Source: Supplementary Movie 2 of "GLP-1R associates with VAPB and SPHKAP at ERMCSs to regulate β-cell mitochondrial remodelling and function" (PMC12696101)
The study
The authors use rat INS-1 832/3 β-cells and mouse and human islets to ask which partners the GLP-1 receptor, a G protein-coupled receptor, engages after agonist stimulation, and whether its signalling affects mitochondria.

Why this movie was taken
It is part of the experiments on where the receptor is found relative to contact sites between the endoplasmic reticulum (ER) and mitochondria. The cells stably express SNAP/FLAG-tagged human GLP-1 receptor, labelled at the surface of living cells with a membrane-impermeable SNAP dye before stimulation (red). Green is SPLICS Mt-ER Long P2A, a transfected split-GFP sensor that marks ER–mitochondria contact sites. The cells were stimulated with the agonist exendin-4 (100 nM in the methods). Single-panel live confocal time-lapse, 54 frames, one every 6 s; acquisition starts 60 s after exendin-4 addition, so there is no pre-stimulation frame. No clock or scale bar is printed.

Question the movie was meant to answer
Where is the labelled receptor relative to ER–mitochondria contact sites after agonist addition, and does this change over time?

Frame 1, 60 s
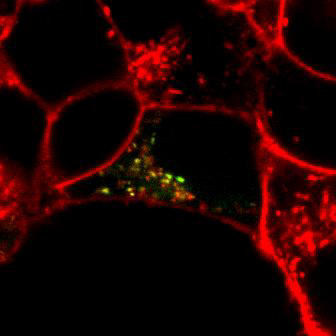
These are tightly packed β-cells carrying the GLP-1 receptor on their surfaces. Agonist-bound receptor normally activates Gs and raises cAMP, which amplifies glucose-stimulated insulin secretion; exendin-4 also drives it rapidly into endosomes, where signalling can continue. At ER–mitochondria contacts, the two organelles lie tens of nanometres apart and exchange calcium and lipids, so receptor arriving nearby could influence mitochondrial function. SPLICS lights up where its halves, one on each organelle, meet. Because reassembled split GFP is generally stable, the sensor is better at showing where contacts are than how fast they dissolve.

One minute after exendin-4, much receptor still outlines the cells, but several also hold dense internal clusters of receptor-bearing vesicles, as in the sensor-negative neighbour in the close-up. Since only surface receptor was dyed, these have been internalised, though without a pre-stimulation frame some may reflect earlier constitutive uptake. The central cell clearly expresses SPLICS. Its contacts crowd into the cytoplasm beside a large signal-free area, probably the nucleus, with a few faint ones in the thin strip beyond. Receptor puncta already overlap or abut many contacts. At confocal resolution this shows proximity, not physical docking, and crowding or spectral bleed-through could contribute. Whether the association persists is the next question.

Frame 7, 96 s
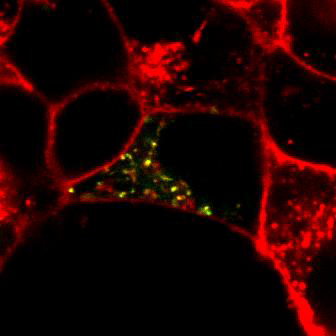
The receptor's association with ER–mitochondria contacts persists as a population, while individual partners keep rearranging. In the SPLICS-expressing cell, receptor-bearing puncta still overlap or abut many contacts beside the probable nucleus, but few spots can be followed confidently from one frame to the next. From about 78 s, double-positive puncta also occupy the narrow corner beside the oval neighbour. Others appear and vanish in the thin peripheral strip and beside the upper membrane, which suggests movement or passage through the focal plane rather than contacts forming and dissolving, especially as reassembled split GFP is stable.

Endosomes probably travel along microtubules while mitochondria and ER shift around them, giving repeated encounters; the vesicle clusters in neighbouring cells also reshuffle. Spots carrying both signals could be receptor endosomes at contacts, but the isolated, mobile ones might instead be autofluorescent lysosomes or bleed-through. Receptor remains plentiful at the surface, and no clear net increase in internalisation or overlap is visible over these 36 s.

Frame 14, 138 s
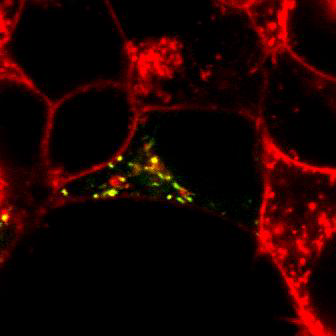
Receptor endosomes and ER–mitochondria contacts keep mixing in the SPLICS-expressing cell, and some of their arrangements now last longer. From about 120 s, a receptor-rich compartment, probably a large endosome or tight group of endosomes, stays in the cytoplasm toward the narrow corner, with contacts along its edges rather than filling it. That favours adjacency over simple bleed-through here, though tethering is not shown. Elsewhere double-positive spots still shift between frames, and contacts thin out near the upper corner and in the peripheral strip, probably through organelle movement or a change of focal plane.

The SPLICS cell is losing receptor signal from its surface. Its upper and lower membranes have each dimmed by roughly half since 60 s and the membrane of the peripheral strip by more, while the oval neighbour's border has lost only about a fifth and receptor inside the SPLICS cell holds steady. Continuing internalisation would do this, although membrane tilting out of focus could contribute. The lower-right neighbour puts out a thin receptor-bearing process, probably a filopodium, at 126–132 s. Its vesicles look rounder and larger, consistent with endosome fusion, but focus could do the same. A neighbour at the field's edge intermittently shows a double-positive spot and faint sensor signal, perhaps a second SPLICS-expressing cell. Overlap has not clearly increased.

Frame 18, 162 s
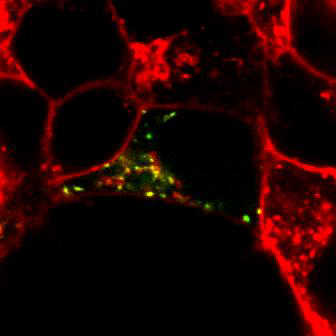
The ER–mitochondria contacts now separate into receptor-associated and receptor-poor populations. By 162 s in the SPLICS-expressing cell, bright contacts with little receptor signal lie in the upper cytoplasm and the thin peripheral strip, while many beside the probable nucleus still overlap or abut receptor puncta. These receptor-poor contacts argue that sensor bleed-through alone does not create the overlap, although autofluorescence could still explain some double-positive spots. The strip's bright spot was absent or faint six seconds earlier, so it probably moved into focus rather than newly formed.

The receptor-rich compartment toward the narrow corner persists to about 156 s, its outline becoming irregular from 150 s with contacts still along its lower edge. By 162 s it is dimmer and more broken up, as if grouped endosomes loosened or partly left the plane. The upper neighbour's cluster also loosens and splits into two groups, probably through endosome transport. Vesicle enlargement in the lower-right neighbour has not been sustained, weakening the earlier suggestion of fusion. Overall overlap shows no clear trend.

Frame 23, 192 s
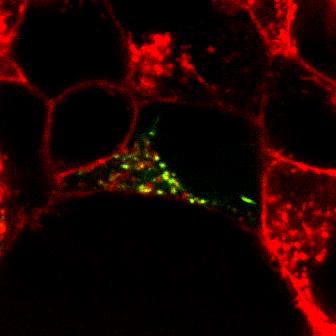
The ER–mitochondria contacts keep their association with receptor endosomes while redistributing within the SPLICS-expressing cell. Contacts near the upper corner shift toward the main cytoplasmic group from 168 to 180 s, leaving a thin, faint extension by 192 s, and those in the narrow corner thin out. Others now form a chain along the edge of the probable nucleus, many still carrying or touching receptor signal. Mitochondria and ER moving together could explain this, though focus may contribute. Toward the narrow corner, receptor gathers again into an irregular patch at 168–186 s with contacts around it, so the earlier loosening there was not lasting.

In the peripheral strip, the bright spot vanishes by 168 s, and an elongated, receptor-poor contact appears at 192 s, possibly along a mitochondrion or stretched by motion during scanning. A dim double-positive spot seems to travel up the membrane facing the lower-right neighbour from 174 to 186 s, which would fit organelle transport.

The split reported in the upper neighbour's cluster was not lasting: its endosomes regroup, then separate again by 192 s. Surface receptor persists around the neighbours, but the SPLICS cell's upper membrane is down to about a third of its 60 s signal while receptor inside the cell was undiminished through 186 s. This fits net internalisation, with focus a possible contributor. Overlap still shows no clear trend.

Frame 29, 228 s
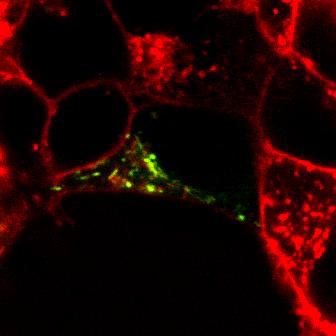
The ER–mitochondria contacts spread again through the SPLICS-expressing cell while a dense group stays beside the probable nucleus. That group has brightened and tightened since about 204 s, with receptor puncta interspersed or abutting, though several contacts are now receptor-poor. Part of that change is a general one: receptor signal in this cell's main cytoplasmic region is about a quarter lower than at 150–186 s, through bleaching, focus or movement out of the plane, so contacts can look receptor-poor without having separated from endosomes. Contacts also return to the narrow corner, some elongated by 228 s, so the earlier thinning there was not lasting. Brief double-positive spots along the rim under the upper membrane suggest organelles passing through the thin cytoplasm around the nucleus.

In the peripheral strip, contacts change from a short, curved arrangement at 216 s to separate spots, then one main spot nearer the lower-right neighbour. This fits mitochondria and ER moving or reshaping together, although identities are lost between frames. These contacts carry little receptor, so association remains selective.

The lower-right neighbour again shows thin receptor-bearing processes at its free edge around 210–222 s, like that at 126–132 s, so these are probably filopodia that come and go. Its endosomes keep reshuffling; overlap still shows no clear trend.

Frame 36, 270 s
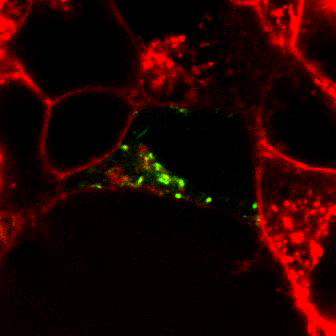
The ER–mitochondria contacts and receptor endosomes in the SPLICS-expressing cell look partly segregated. From about 258 s, bright, receptor-poor contacts line the edge of the probable nucleus, while receptor puncta gather mainly in patches on the narrow-corner side. Contacts still touch or interleave with those patches, and receptor at contacts remains about twice as bright as in the surrounding cytoplasm, as it was at 228 s. Receptor signal across the cell is now about a third below its level at 60 s, so fading alone would make contacts look receptor-poor. Organelles sorting into different parts of the cytoplasm could add to this, but real separation is not shown.

In the peripheral strip, contacts reach the membrane facing the lower-right neighbour by 240 s, and one or more stay near it through 270 s, probably as mitochondria and ER move into the cell edge. Overlap there could involve surface receptor on either cell rather than endosomes. Contacts thin in the narrow corner and appear under the upper membrane from 264 s.

The lower-right neighbour's thin processes are most numerous at 240–246 s, with others at 234 and 258 s and faintly at 270 s, which supports dynamic filopodia.

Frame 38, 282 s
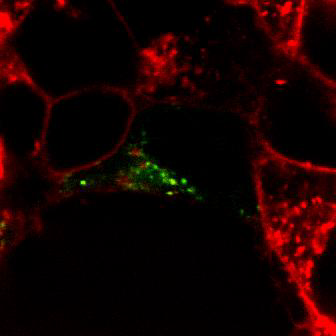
The ER–mitochondria contacts stay interleaved with receptor endosomes in the SPLICS-expressing cell, with no real change in their relation over these two frames. Bright, receptor-poor contacts still line the probable nucleus at 276 s. By 282 s the group looks more finely divided, with receptor patches touching it toward the narrow corner and a few double-positive spots along the lower membrane. That frame cannot show whether the partial segregation grows or softens, because receptor signal drops by about a third across the whole field, cell-free background included. A brightness dip of this kind is not receptor redistribution.

In the peripheral strip, the bright contact beside the lower-right neighbour appears farther from the membrane at 276 s, and only faint contacts remain at 282 s. Mitochondria and ER probably moved inward or out of the plane; contact signal dims less than receptor signal, and this is not evidence of contacts dissolving.

The lower-right neighbour's receptor compartments look smaller at 282 s, but the same dip could trim their edges. Several double-positive spots in the cell at the field's edge strengthen the case that it also expresses SPLICS.

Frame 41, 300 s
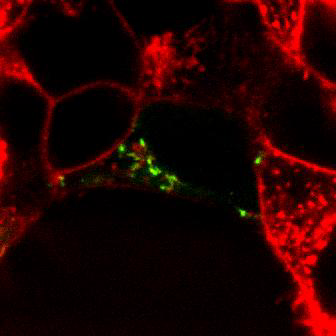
The ER–mitochondria contacts extend back to the SPLICS-expressing cell's edges while their main group stays interleaved with receptor endosomes. In the peripheral strip, contacts are faint through 294 s, then one is bright at 300 s with weak receptor signal between it and the neighbour's membrane. That return supports organelles moving or refocusing over contact loss at 282 s. Another contact appears at 294 s higher along the same border, where three cells meet, and remains at 300 s; mitochondria and ER probably slid through the thin cytoplasm around the nucleus, although surface receptor there could mimic association.

Contacts also reach the tip of the narrow corner at 288–294 s, some double-positive, then dim. A rod-like one near the upper corner is largely gone by 300 s. Beside the probable nucleus, contacts look coarser and partly surround a receptor patch, which again favours adjacency over complete overlap. Association remains selective, with no clear trend.

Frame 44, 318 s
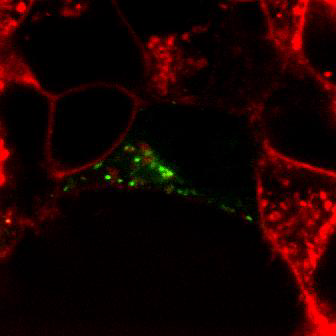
The ER–mitochondria contacts keep moving through the SPLICS-expressing cell, and one now gives a clearer hint of a path. The contact at the three-cell border at 300 s is followed at 306 s by a bright, receptor-poor spot farther up, then by a dimmer one slightly inward at 312 s; none remains there at 318 s. If these are the same contact, mitochondria and ER carried it around the probable nucleus before it left the plane.

Beside the nucleus, contacts form elongated chains at 306–312 s, then a compact patch at 318 s, with separate rounded contacts toward the narrow corner. Several of these are receptor-poor, although receptor patches lie among or beside them, including one near the upper corner that has kept its place since 300 s. Mitochondrial reshaping or focus could explain the change. In the peripheral strip, contacts disperse and dim, then line the lower edge, one beside a small receptor spot.

Receptor signal dips across the whole field at 318 s, so the neighbours' endosomes looking more discrete then, and some contacts looking receptor-poor, need not reflect any change in trafficking. Overlap still shows no clear trend.

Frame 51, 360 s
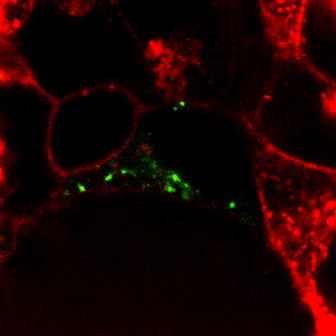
The ER–mitochondria contacts gather along the probable nucleus toward the peripheral strip, forming threadlike rows at 348–354 s that suggest contacts spaced along elongated mitochondria. Receptor puncta remain among them, but by 360 s the brightest contacts are receptor-poor and a receptor patch sits apart, nearer the upper corner. A patch has been visible near that corner in most frames since 300 s, faintest around 342–348 s. Receptor signal in this cell is now about a third of its level at 60 s, so receptor-poor contacts cannot be taken as separation.

In the strip, bright, receptor-poor contacts shift back and forth from 324 to 342 s without a net advance, either one contact reversing or different ones passing through the plane. One lies closer to the lower-right neighbour at 348 s and stays nearly still to 360 s, as if its organelles had paused. Another contact abuts that neighbour's membrane from 324 to 348 s, where surface receptor could explain its double signal, then disappears. Two receptor-poor contacts appear under the upper membrane at 360 s.

In the upper neighbour, endosomes condense into a bright compartment at 354–360 s, through clustering or fusion. Receptor-rich spots on the oval neighbour's membrane could be receptor clusters or endosomes just beneath it.

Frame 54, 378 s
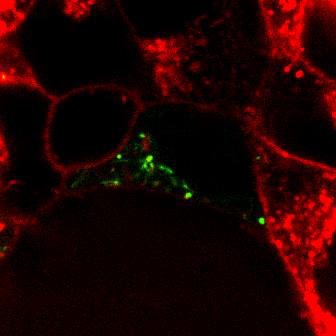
The ER–mitochondria contacts spread out from the dense row beside the probable nucleus while staying close to receptor endosomes. A receptor patch near the upper corner keeps its position from 360 to 378 s as contacts rearrange around it, ending with contacts above and below. This favours lasting proximity, with partners exchanging at its edges. By 378 s some contacts lie in thin streaks, probably along mitochondria, and a few spots are double-positive; overlap shows no clear trend.

In the peripheral strip, the paused contact dims near the membrane by 366–372 s, then a bright, receptor-poor contact abuts the lower-right neighbour at 378 s. It may have resumed its advance or been replaced. Contacts under the upper membrane appear farther along at 372 s and are gone by 378 s, again suggesting transit.

The upper neighbour's receptor compartment loosens into scattered endosomes, so the condensation was probably reversible clustering rather than fusion. A receptor spot just inside the oval neighbour's membrane could be an endosome.

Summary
Exendin-4 activates the GLP-1 receptor, which normally raises cAMP through Gs and is then internalised into endosomes. By 60 s these β-cells already hold dye-labelled receptor both at the surface and in internal vesicles. In the SPLICS-expressing cell, ER–mitochondria contacts crowd beside the probable nucleus, and many overlap or abut receptor puncta. Between 60 and about 190 s this cell's upper membrane loses roughly two-thirds of its receptor signal while receptor inside holds steady, which fits continuing internalisation, though focus could contribute. Endosomes and contacts rearrange continually, probably through transport and reshaping of mitochondria and ER. A receptor-rich compartment bordered by contacts persists from about 120 to 156 s and gathers again at 168–186 s; receptor-poor contacts are evident by 162 s. From about 200 s receptor signal in this cell fades, to about a third of its starting level by 378 s, and contacts look increasingly receptor-poor. The oval neighbour's border fades by more than half too, whereas receptor inside the lower-right neighbour changes little, so bleaching, focus and trafficking cannot be separated. Brief dips at 282, 318, 342 and 372 s affect receptor signal across the whole field and are not biological.

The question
Partly answered. Labelled receptor lies at the surface and in internal puncta, some overlapping or adjoining contacts throughout. Pixel by pixel, receptor and contact signals correlate at about 0.6–0.7 from 60 to about 320 s, against about 0.1 when one is displaced by several pixels, and receptor at contacts stays at least twice as bright as around them. The association is therefore there from the first frame and does not build up. Contacts that look less overlapped at 270 and 300 s mostly reflect fading receptor. In the last minute the correlation falls to about 0.5, but both signals are weak by then, so separation is not shown. Sensor bleed-through is small, since some late bright contacts carry about a tenth as much receptor-channel signal. One clearly expressing cell, no pre-stimulation or vehicle control, and confocal resolution mean the movie cannot show that exendin-4 recruits receptor to contacts or that they physically dock. The sensor reports gaps of about 40–50 nm and may reverse poorly [PMC5988678]. In the study's EGFP-VAPB movie, one cell already has a juxtanuclear receptor cluster before scattered endosomes appear, so some early clusters here may also be constitutive.

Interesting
First, contacts border receptor compartments at about 120–156 s and around a patch near the upper corner seen in most frames from about 300 s to the end. Endosomes might form three-way associations with ER and mitochondria. Confidence is moderate for adjacency, low for tethering. Correlative electron microscopy, and comparison with randomised endosome positions, would test this.

Second, contacts repeatedly appear in the thin peripheral cytoplasm, often with little receptor, and reach the lower-right neighbour's membrane (240–270, 324–348 and 378 s). Mobile mitochondria with attached ER might serve local calcium handling. Confidence is moderate for movement, low for function. Fast volumetric imaging with mitochondrial and ER markers, plus microtubule disruption, would test it.

Third, the upper neighbour's receptor cluster loosens and regroups, condensing at 354–360 s and scattering by 378 s. It could be a dynamic recycling or sorting hub rather than endosomes fusing. Confidence is moderate for reorganisation, low for identity, because focus varies. Rab5, Rab11 and Golgi markers, volumetric imaging and dynein inhibition would help.

